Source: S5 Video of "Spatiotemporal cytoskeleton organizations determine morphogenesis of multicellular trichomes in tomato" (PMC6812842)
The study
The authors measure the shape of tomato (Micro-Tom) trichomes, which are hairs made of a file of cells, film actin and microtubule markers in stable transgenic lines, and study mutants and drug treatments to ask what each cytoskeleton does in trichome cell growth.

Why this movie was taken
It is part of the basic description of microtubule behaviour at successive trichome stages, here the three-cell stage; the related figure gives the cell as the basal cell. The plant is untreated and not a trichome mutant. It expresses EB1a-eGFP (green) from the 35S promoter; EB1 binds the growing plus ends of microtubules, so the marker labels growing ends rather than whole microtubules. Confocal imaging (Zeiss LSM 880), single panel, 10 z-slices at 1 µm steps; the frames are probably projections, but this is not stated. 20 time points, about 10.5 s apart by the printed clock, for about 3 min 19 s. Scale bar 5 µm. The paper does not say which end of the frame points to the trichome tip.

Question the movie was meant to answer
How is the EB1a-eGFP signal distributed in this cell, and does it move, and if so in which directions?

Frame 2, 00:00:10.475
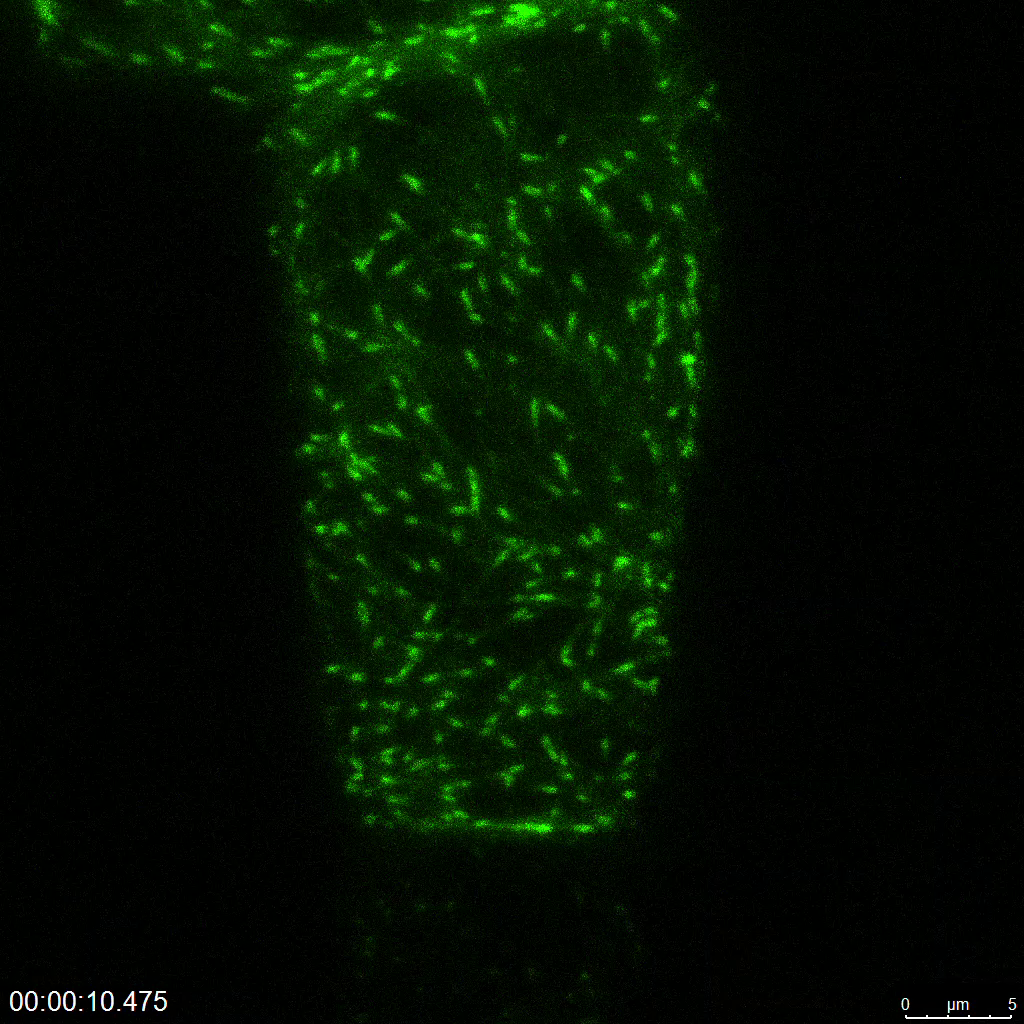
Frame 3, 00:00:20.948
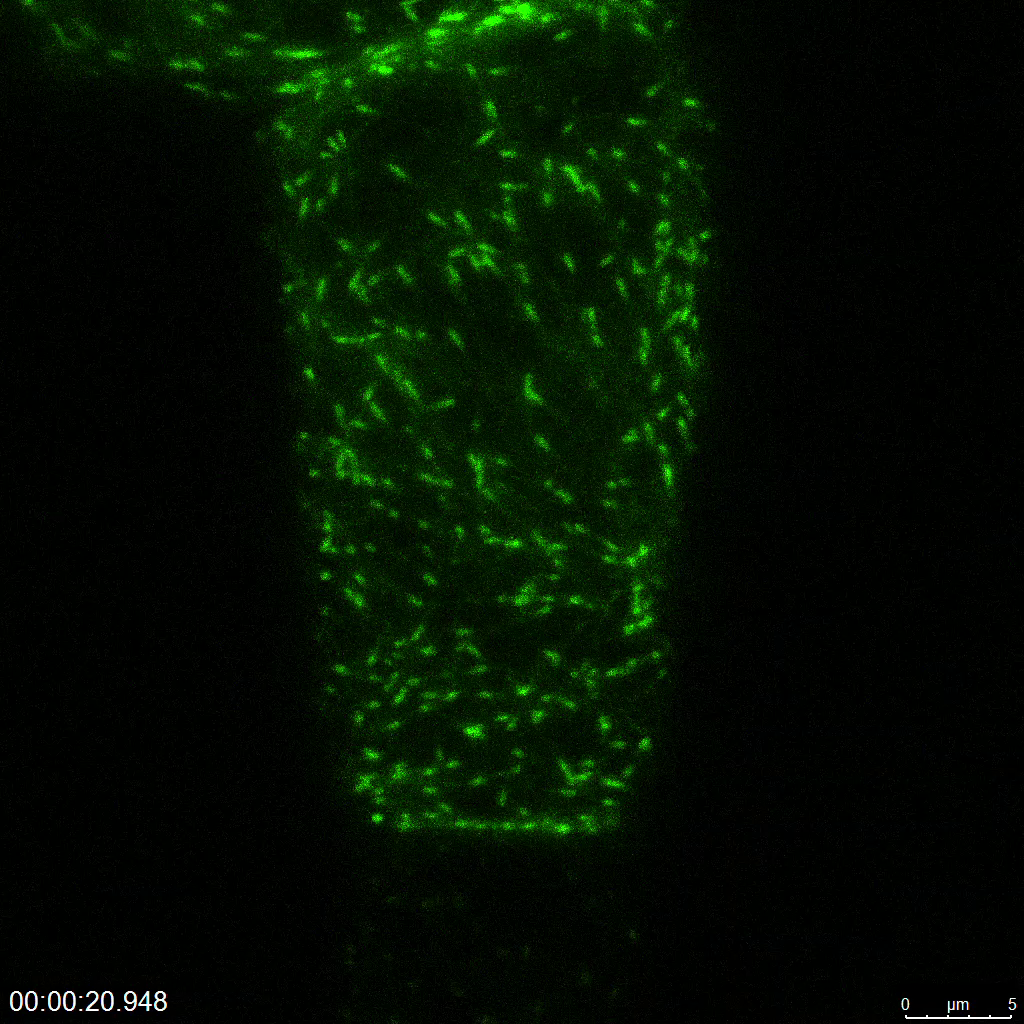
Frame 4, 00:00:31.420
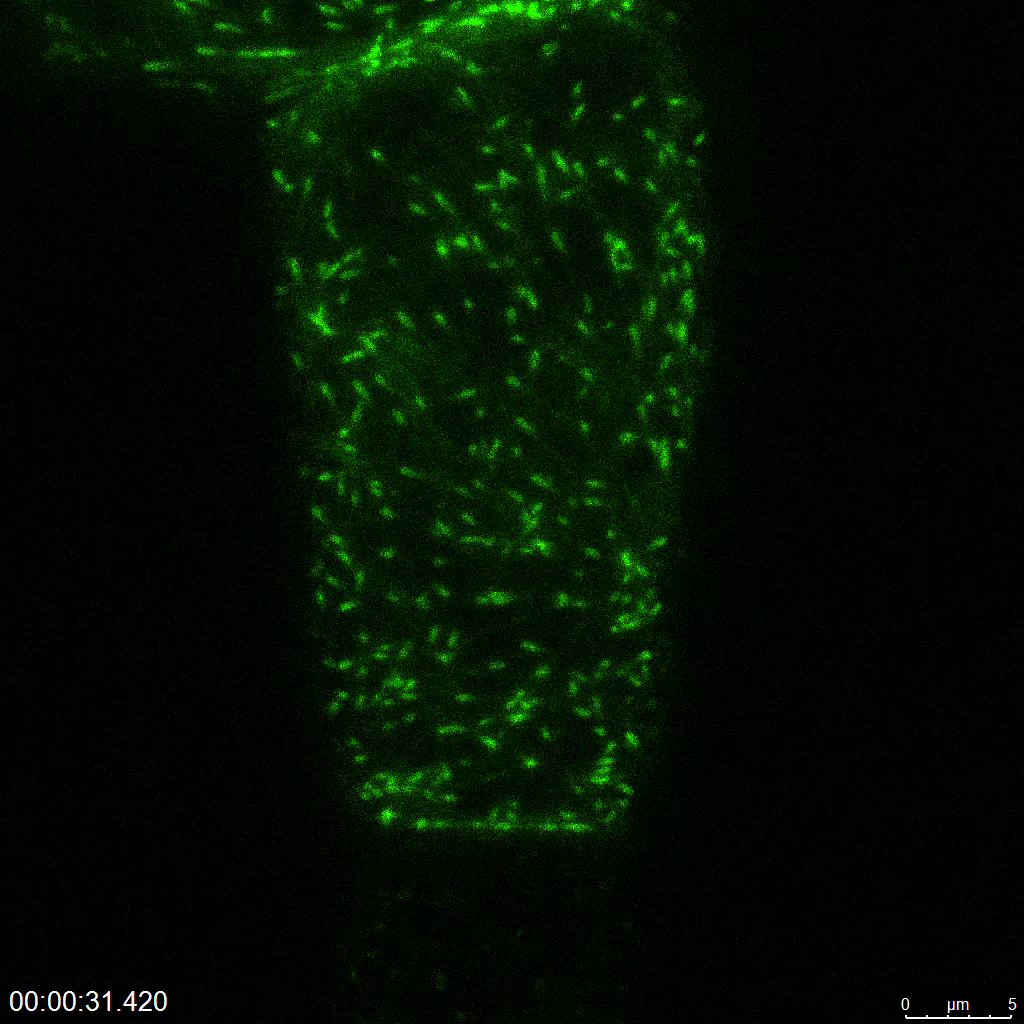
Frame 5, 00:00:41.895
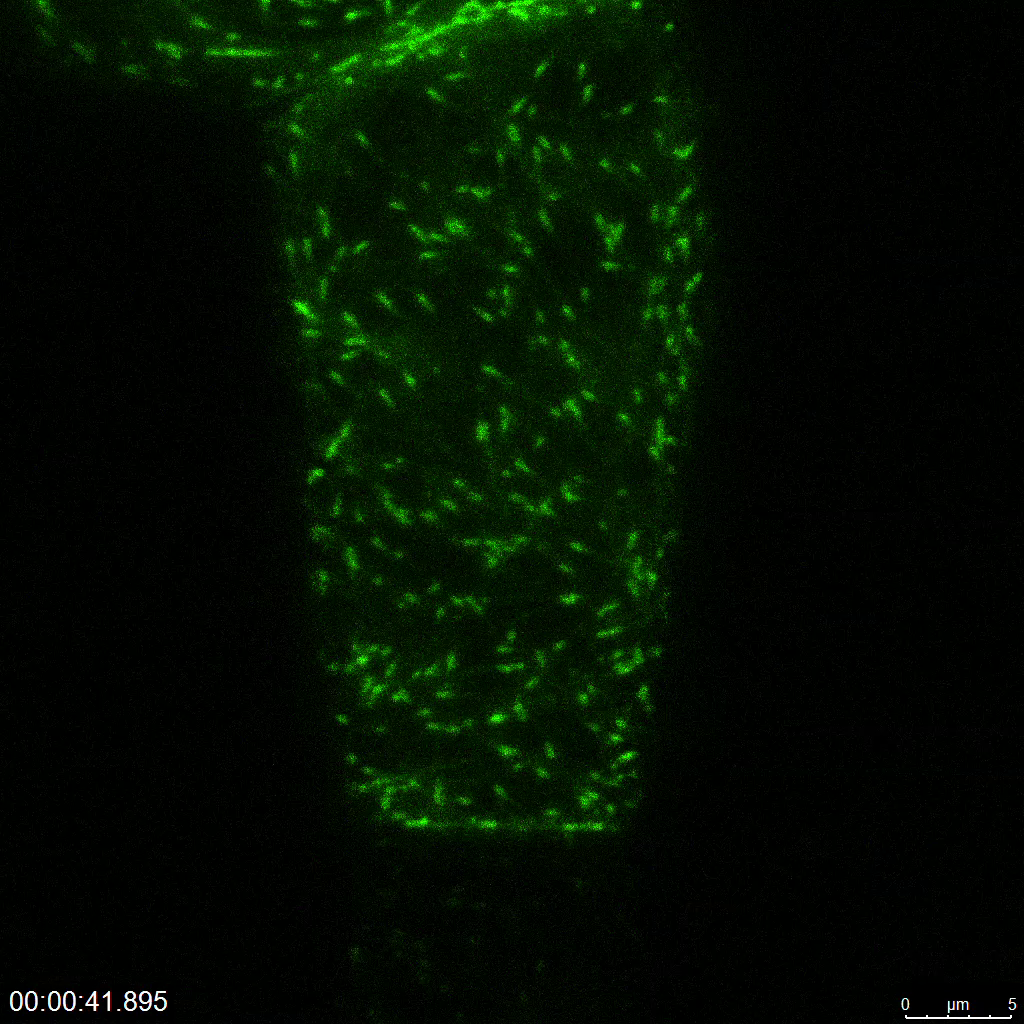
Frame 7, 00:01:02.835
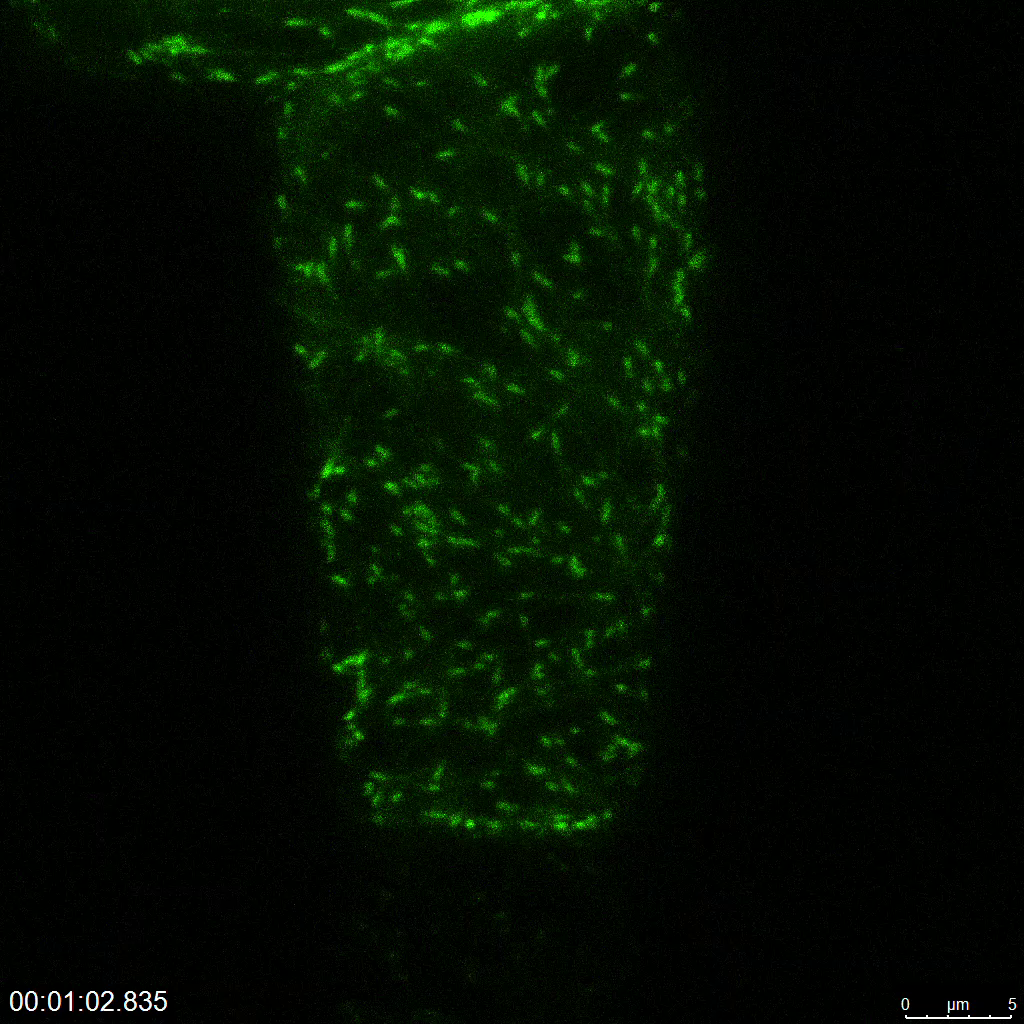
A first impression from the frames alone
One cell surface carries two domains of opposite net plus-end heading, diverging from an off-centre zone. Seen: pooled lengthwise and oblique EB1a-eGFP comets in the wider half reappear about 1 µm nearer the wider end in each interval. Nearer the cross wall, most non-transverse comets head toward that wall, a weaker majority that is clearest at frame 5 and in frames 15-20. The cross wall does not shift along the cell axis, so drift cannot produce opposite headings. Established: EB1 marks growing ends, so comet travel reports polymerisation direction, and plant cortical arrays have no centrosome. Inference: biased nucleation in the divergence zone, or selective survival of outward-growing ends, could set up two polarity domains along one growing hair cell. The background mentions only movement and does not describe a polarity map.

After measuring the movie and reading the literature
Hair-cell microtubules mostly grow toward the wide end
In one young tomato hair cell, 87% of the clearly directed steep microtubule ends in the wide two-thirds grow toward the wide (probably basal) end, while near the narrow end growth is mostly crosswise and only 59% of the steep ends lean toward the end wall.

The part of the claim that fails should come first. The narrow third of this hair cell is not a clear domain of opposite growth. Of 256 clearly directed steep comet sightings there, 152 (59%) head to the cross wall; in frames 1-7 the split is 50 to 46. Most comets there run crosswise in both directions, comet tail shape shows no bias, a pooled pair count shows none, and frame 5, cited as clearest, is near zero.

The wide two-thirds are different. There 609 of 699 steep sightings (87%) head to the wide end, at about 5 µm/min. This holds in 18/19 and 19/19 frame pairs on the two sides, and comet tails, which need no linking between frames, trail the right way (p=3e-9). Drift is negligible. The stream is carried mainly by one slant of microtubule; the crossing slant is only 65-76% polar. These are sightings in one face of one cell.

A weak lean to the cross wall is nevertheless present (index -0.144±0.037, p=0.0012). It looks strongest late (50/70), but within a fixed central strip it is as strong early as late, so the apparent growth may come from the shrinking imaged area. The switch averages about a third of the way from the wall, yet moves between windows by up to about 110 px, or 5 µm. I read the cell as one polar oblique domain beside a mixed transverse zone; two opposed domains remain possible, about one in four. Biased nucleation and selective survival are untested.

The only other EB1 movie shows base-directed growth in 3/3 lower boxes of one two-cell-stage top cell, though the right-hand box is no stronger than its nulls, and no reproducible direction in the 4 tip and upper boxes. It does not show a second domain, nor does it test the paper's statement that comets there frequently move to the tip.

The paper says comets in the present cell move spirally up or down, and Fig 4 plots angle and anisotropy, not sign by position. Fig 4K suggests the wide end is the base (inference). The nearest opened paper, PMC3212562, reports 89% of EB1 comets leaving new cross-wall edges in Arabidopsis. What is left as new is a signed map in one tomato trichome cell: a new case of a known kind. Faster imaging around many hairs with a nucleation marker would decide the rest.

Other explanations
1. Two truly opposed domains diverging from an off-centre zone (first reader). For: narrow-end index -0.144±0.037; frames 15-20 50/70 toward the wall; central strip negative in all three windows. Against: 50/96 in frames 1-7, null tail skew, mainly transverse lobes, switch moves y 630 to 520 to 560. About 25%.
2. The apparent late strengthening is a sampling effect: the imaged cap shrinks. For: narrowing and no rise in a fixed central strip. It explains the change in time, not the main stream. About 60% for the time change (not exclusive).
3. Aliasing at 10.5 s: unlikely in the wide part (lag 2, tail skew); not excluded in the narrow part. Faster imaging is needed and cannot be done here.
4. Drift: axial <=0.3 px per frame against 13-16 px steps. Excluded.
5. Nucleation at the narrow cross wall with plus ends leaving it, as in PMC3212562. For: bulk growth is away from that wall. Against: the zone beside it is mixed and leans toward it. About 5%.

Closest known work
PMC3212562 (opened), nearest: EB1b-GFP in newly divided Arabidopsis cells; 88.8% of comets leave the new cross-wall edge and 94.1% enter the opposite edge, lost or mixed when expansion starts. Same: net polarity across a cell. Differs: tomato hair cell; wall-side third transverse and mixed; S4 stream goes toward the cross wall.
PMC6812842 (source, opened): same cell, both directions, no map.
PMC6124560 (selected passages opened): EB1 and array organisation; no polarity map there.
PMC4574192, PMC5074588 (word-searched): Arabidopsis trichomes; no EB1 polarity found.
Left as new: the signed map in one tomato trichome cell. Recalled, untested leads: Dixit 2006 (guessed id not in collection), Chan 2007, both on polarity in cortical arrays.

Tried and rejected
Neighbour-pair counts found no narrow-end axial bias; they pool all orientations. Forward-only S4 correlation suggested a base-directed upper-left box, not reproduced. A sector-averaged S4 test was weak and peak location was used instead. The idea that the narrow-end lean grows with time was dropped for the central strip. Orientation script crashed, rerun. Last literature search refused. Not possible here: faster imaging, whole circumference, more cells, a nucleation marker.

